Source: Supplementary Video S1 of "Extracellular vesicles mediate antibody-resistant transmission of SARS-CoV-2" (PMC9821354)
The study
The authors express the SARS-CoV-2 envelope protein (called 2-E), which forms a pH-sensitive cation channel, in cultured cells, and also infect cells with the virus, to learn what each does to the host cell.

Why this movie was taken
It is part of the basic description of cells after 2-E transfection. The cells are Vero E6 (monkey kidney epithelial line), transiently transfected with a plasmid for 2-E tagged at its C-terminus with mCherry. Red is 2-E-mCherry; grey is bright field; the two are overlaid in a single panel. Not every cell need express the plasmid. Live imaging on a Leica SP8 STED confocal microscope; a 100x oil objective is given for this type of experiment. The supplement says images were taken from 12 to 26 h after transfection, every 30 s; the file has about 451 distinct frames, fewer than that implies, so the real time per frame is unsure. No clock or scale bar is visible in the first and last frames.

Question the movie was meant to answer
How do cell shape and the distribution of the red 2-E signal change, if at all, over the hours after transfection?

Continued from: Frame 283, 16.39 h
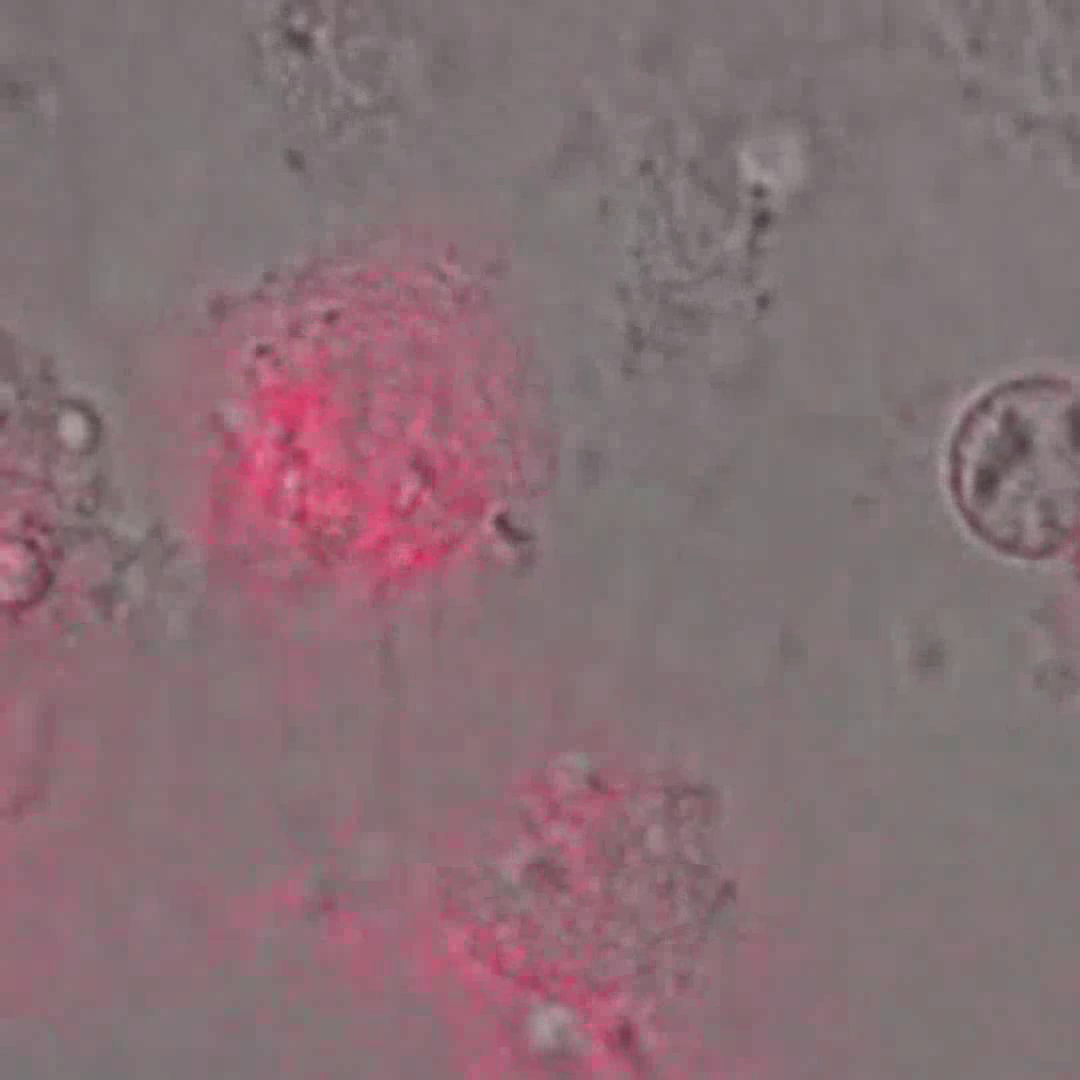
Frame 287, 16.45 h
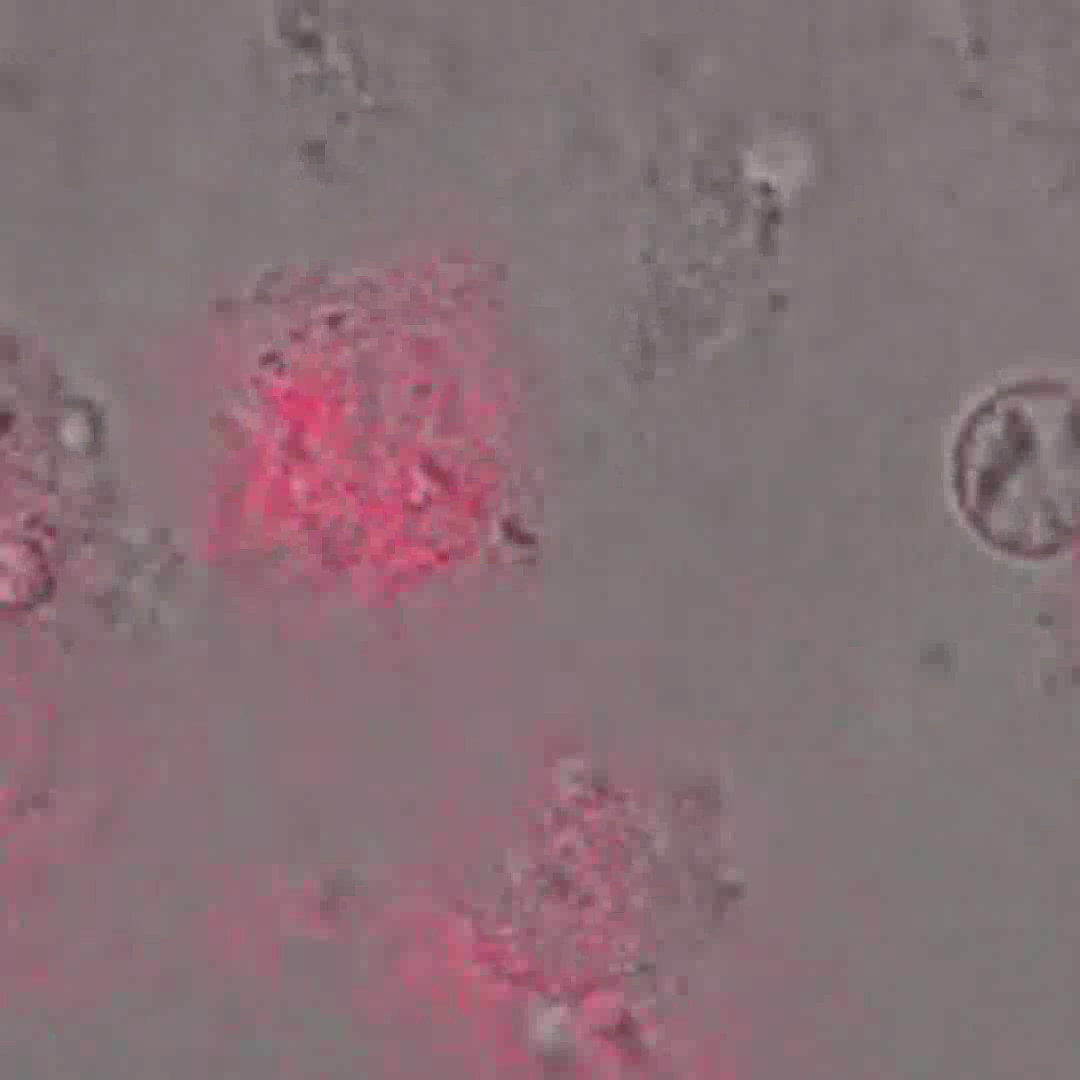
The cells held their state through another focus jump: 2-E-mCherry nearly vanishes from every expressing cell just after 16.40 h and returns by 16.45 h, too fast for loss and resynthesis.

The far cell's change outlasts the jump, since its nucleus returns at about the same reduced size and still without a visible spread margin. This makes a purely focal explanation less likely. The round body is smaller than the nucleus was at 16.20 h, so it is too small to be the whole cell rounded up and is better read as a contracted nucleus. No clear further shrinkage or blebbing shows, though a few minutes are too short to say that the collapse has stopped. Its dark inner bodies look more solid against a clearer interior, which could be chromatin clumping or just a different depth.

In the tapered cell, 2-E now forms a coarse mesh across the cell centre and the crescent is less distinct, so membrane merging is not supported. While defocused, its neighbour's vesicle turns from bright to dark but the large spheres elsewhere stay bright, suggesting they differ in height or contents and may not be the same kind of compartment.

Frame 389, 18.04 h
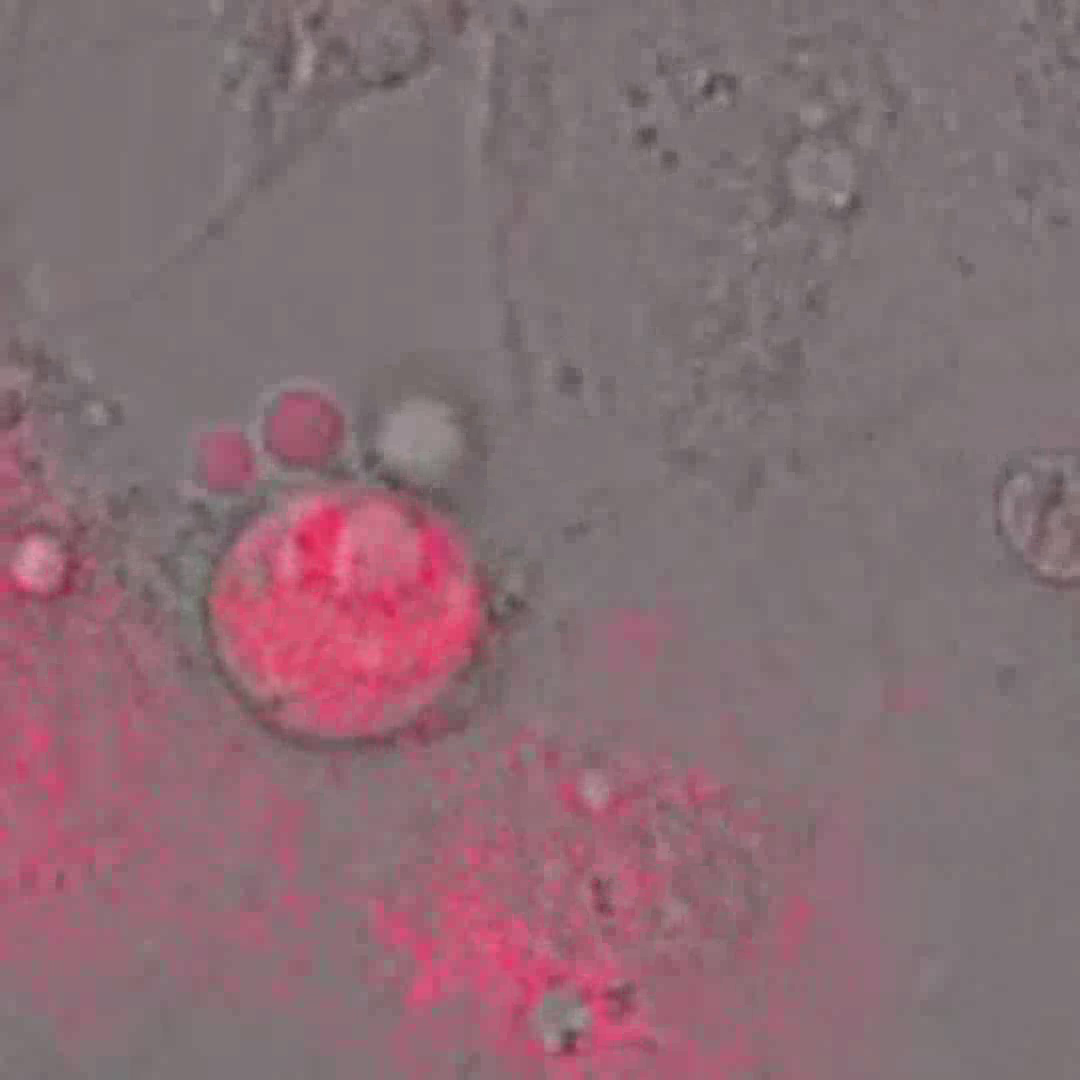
The tapered cell loses its hold on the substrate, blebs and rounds up, the clearest injury so far to a cell with strong 2-E expression. Its tip still reaches up at 16.85 h, shortens by 16.98 h and has pulled in to a curved margin by 17.10 h; its last attached corners retract until it is almost spherical at 18.04 h. Actomyosin contraction with adhesion loss probably drives this, opening a gap beside the upper neighbours, one of which keeps a thin process.

Blebbing begins at about 17.16 h, before rounding is complete. Between 17.2 and 17.6 h smooth blebs swell and sink back within minutes on both flanks, as expected where pressure lifts the membrane and a re-forming cortex pulls it in, so the cell is still mechanically active. Some do not retract: by about 17.7 h two clearly labelled spheres and one pale one sit beside the cell, the pale one perhaps only out of focus. Their even fill could be fine ER or cleaved mCherry. 2-E crowds around a pale round body, perhaps nucleus or vacuole; its brightening probably reflects packing into a thicker cell.

Large blebs favour apoptosis-like death over mitotic rounding, but pyroptosis or another route remains possible. The brightest and unlabelled cells stay spread, so neither 2-E level alone nor general imaging stress explains the timing. The far nucleus contracts by another fifth or so.

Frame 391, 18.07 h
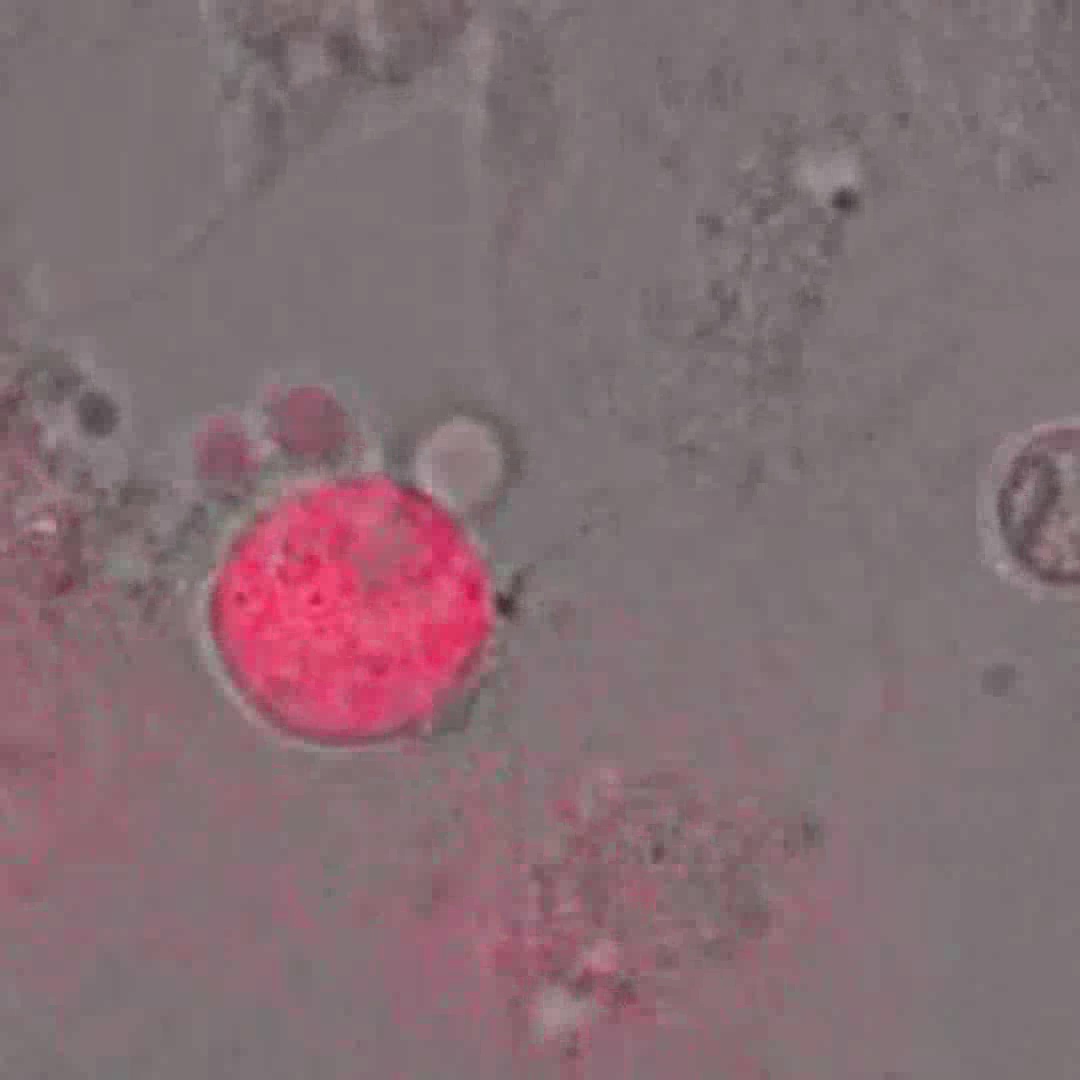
The rounded cell probably did not change its state in these two minutes. The flat cells' 2-E-mCherry fades together while the rounded cell stays bright, which fits focus rising above the sheet rather than protein moving or being lost.

The new plane cuts through the rounded cell's upper part, where 2-E fills nearly the whole profile. Only small dark holes interrupt it, perhaps vesicles or lipid droplets, and the pale round body is now indistinct, so it probably lies at another depth. The cell's ER and other 2-E membranes seem to have been packed throughout the sphere. The cell neither shrinks nor fragments, and its blebs persist; the pale one now shows faint mCherry and sits against the cell, so its earlier lack of signal was at least partly focal. Retained signal does not prove an intact plasma membrane, because 2-E is anchored in membranes.

The far body stays sharp with a pale outer halo while the sheet blurs, so it too stands tall. At only about half the rounded cell's diameter and smaller than its own earlier nucleus, it is more likely a contracted nucleus with little cytoplasm around it than a whole rounded cell.

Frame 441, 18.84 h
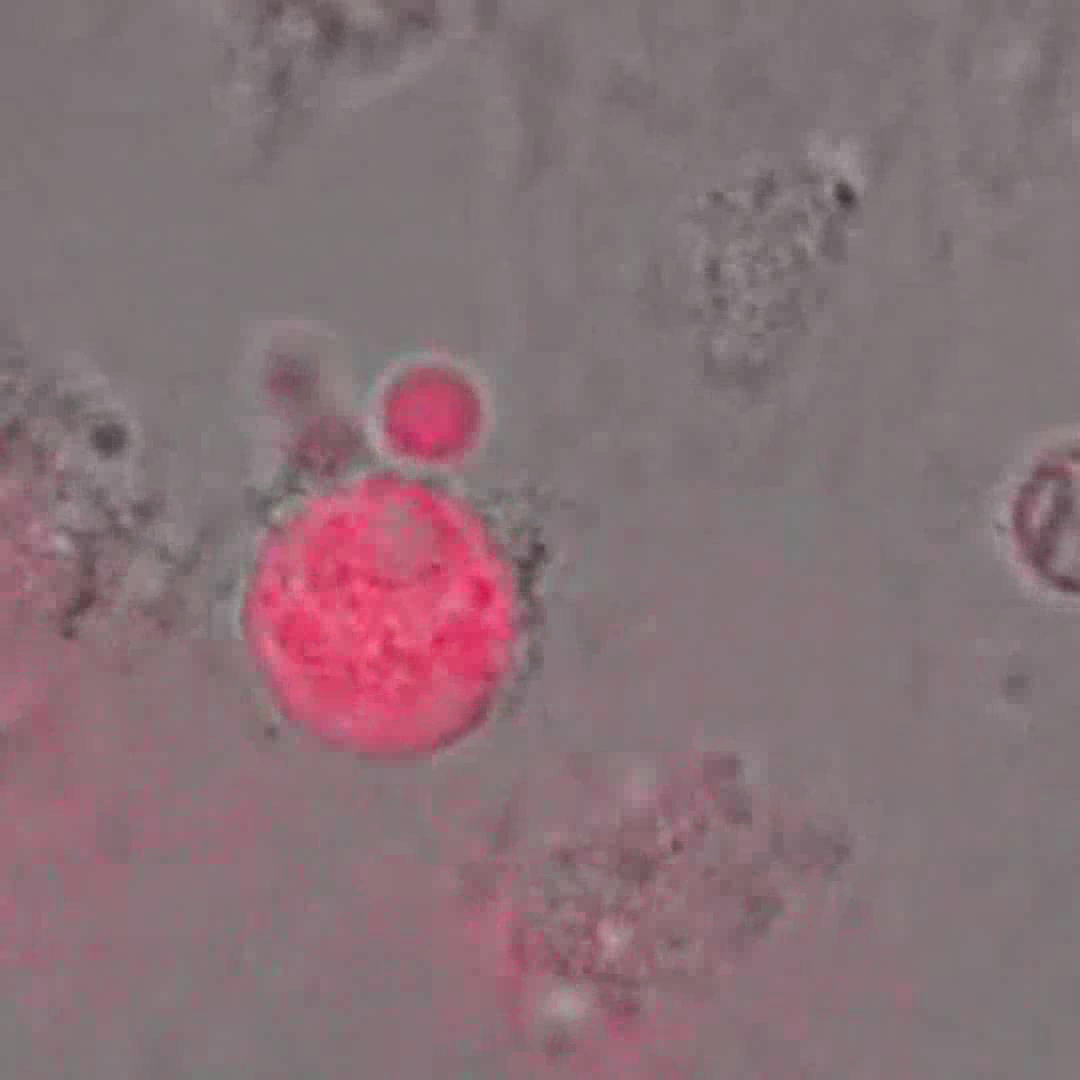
The rounded cell stays in its blebbed state instead of breaking apart or spreading again. Its body stays nearly spherical, at about the same diameter and full of 2-E-mCherry, but it shifts sideways more than the neighbouring cells, as expected if few adhesions hold it.

Its blebs are still mobile. The pale one moves outward to about 18.5 h with a short, pale link at its base, then turns to bright, even mCherry within about two minutes near 18.53 h and keeps it. Its edge contrast reverses in the same step while the cell body's signal is steady, so the bleb most likely moved into the focal plane; in the companion movies of 2-E-mCherry cells, tethered blebs also switch between pale and labelled as they swing. Inflow of cytoplasm and 2-E membrane through an open neck is possible but not needed. The two dimmer blebs rearrange and blur, but none is shown to detach.

The pale inner body reappears from about 18.16 h, enclosed by 2-E, supporting its earlier loss as an effect of depth; a displaced nucleus is likely, a vacuole possible. The unlabelled cell and the flat expressing cells do not round up, so death is not spreading in step.

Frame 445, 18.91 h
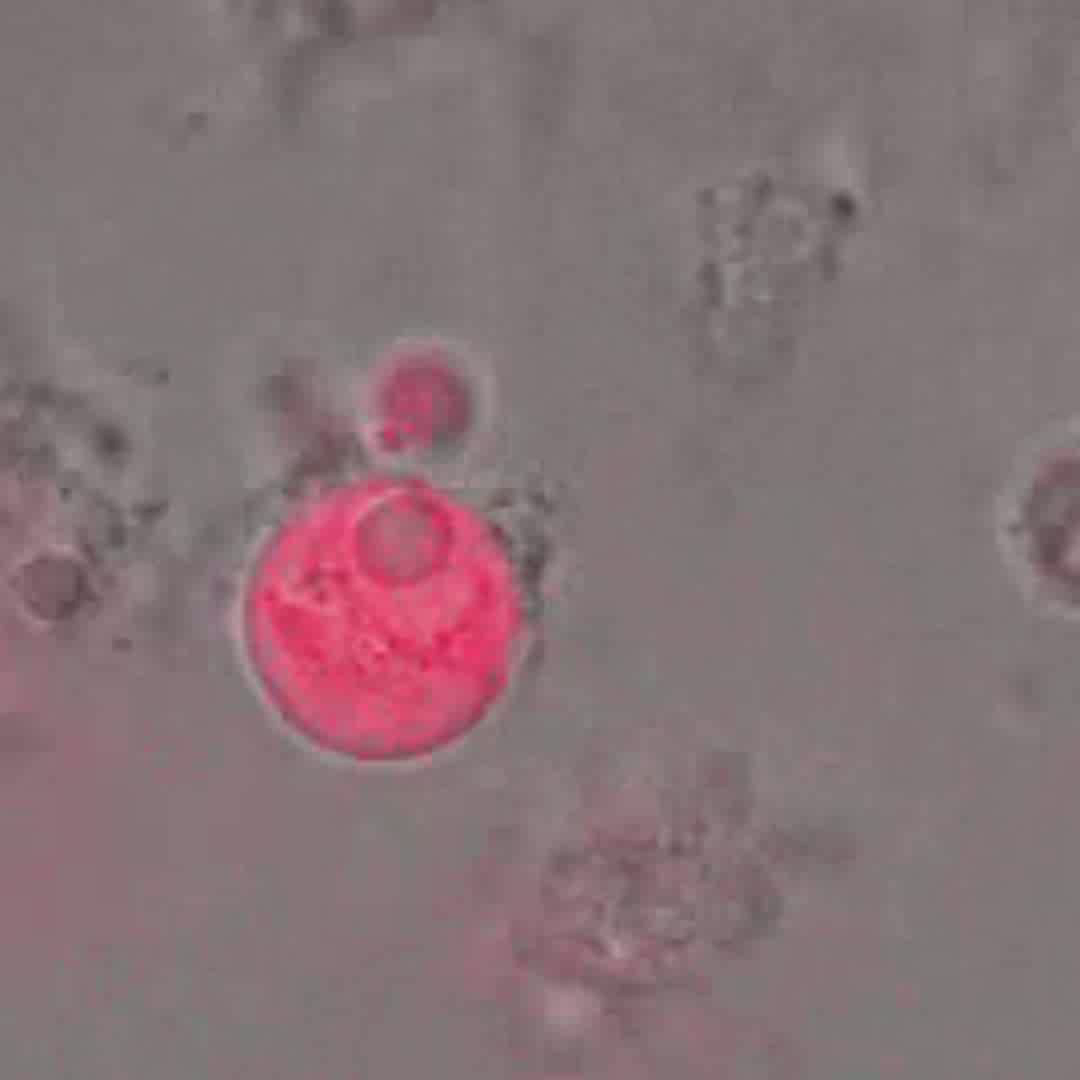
The rounded cell probably stayed in the same blebbed state through another focus jump: 2-E-mCherry blurs everywhere at 18.88 h and returns by 18.89-18.91 h, and the cell keeps its near-spherical outline and size. The fainter haze in the flat cells fits a slightly higher plane, not loss of protein.

The new depth shows the cell's pale inner body as a smooth, eccentric sphere about a third of the cell's width, with 2-E packed around it. Its small size and lack of visible nucleoli weaken the earlier preference for a displaced nucleus; a large vacuole or a shrunken nucleus both fit.

The bright bleb now looks dimmer and uneven, so its apparent mCherry content depends strongly on depth. A 2-E-bright dot lies at its base, between it and the cell. This could be membrane inside the bleb, a remnant of the neck or a small separate vesicle beneath it, so it does not settle whether the even fill is ER or free mCherry.

Round bodies become visible in the labelled cell alongside and in the unlabelled cell, probably existing vesicles brought into view rather than sudden vacuolation.

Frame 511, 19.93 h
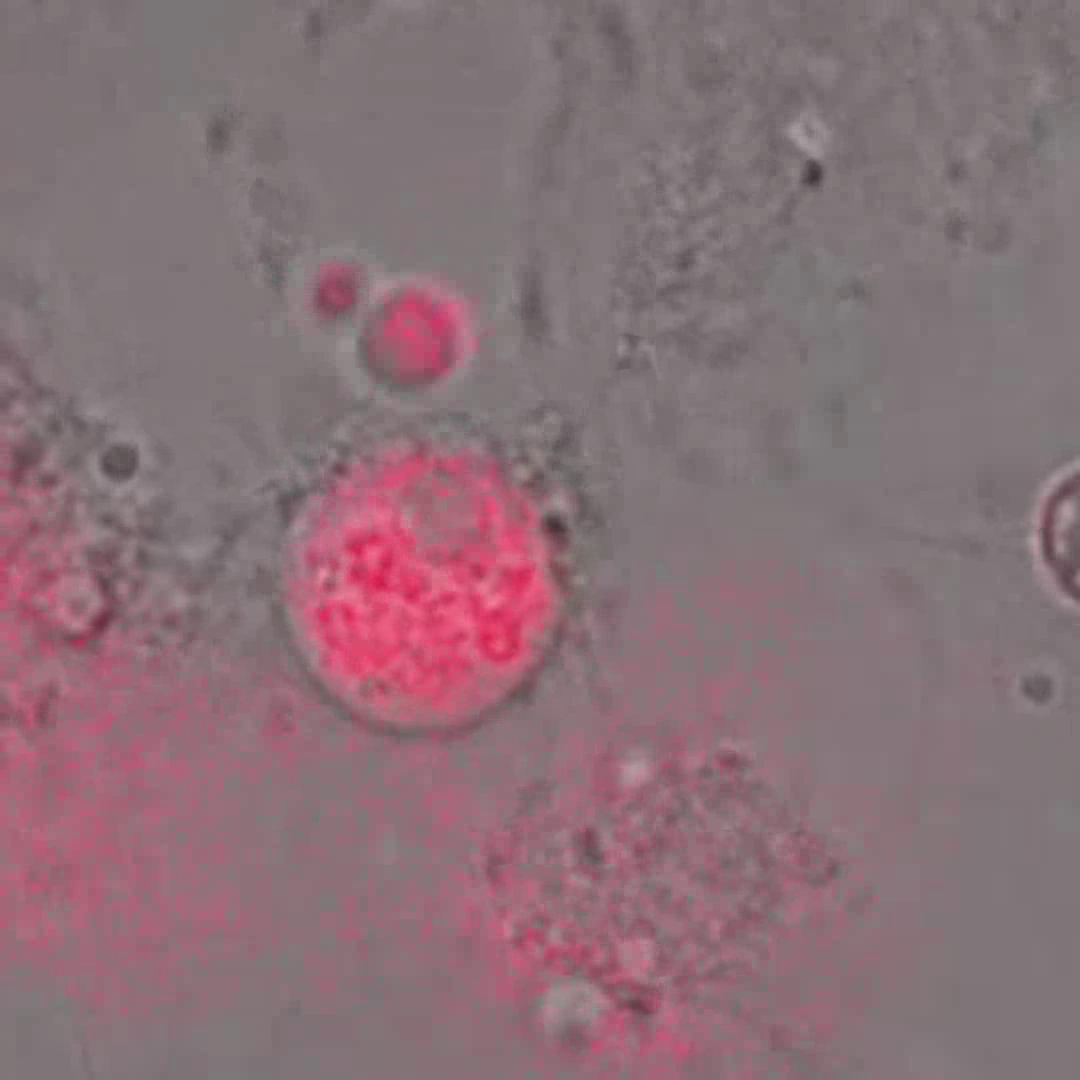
The rounded cell now seems to shed its largest bleb while its body stays intact. The bright bleb touches the cell until about 19.03 h, has moved off by 19.09 h, lies more than its own width away by 19.25 h, then drifts back closer by 19.93 h without rejoining. The small labelled dot at its base is left behind as a separate vesicle, so the neck region probably pinched off in pieces. The bleb's wandering fits a free vesicle carried by medium currents, but in a companion movie of a 2-E-mCherry cell a bleb hangs on a fine thread, so an unseen tether is possible. It keeps 2-E-mCherry and roughly its size, so it probably sealed, like an apoptotic body or large extracellular vesicle; whether its fill is ER or free mCherry is open. Smaller labelled blebs also shift; the one nearest the cell is gone from view by about 19.76 h, by release, fusion or loss of focus.

The cell body neither swells nor shrinks measurably, arguing against gross lysis or wholesale apoptotic fragmentation so far. Its 2-E looks more clumped, with a paler rim, and the pale inner body fades; but focus appears to have drifted toward the sheet, where haze strengthens, so membrane condensation is unproven. The flat neighbours remain spread.

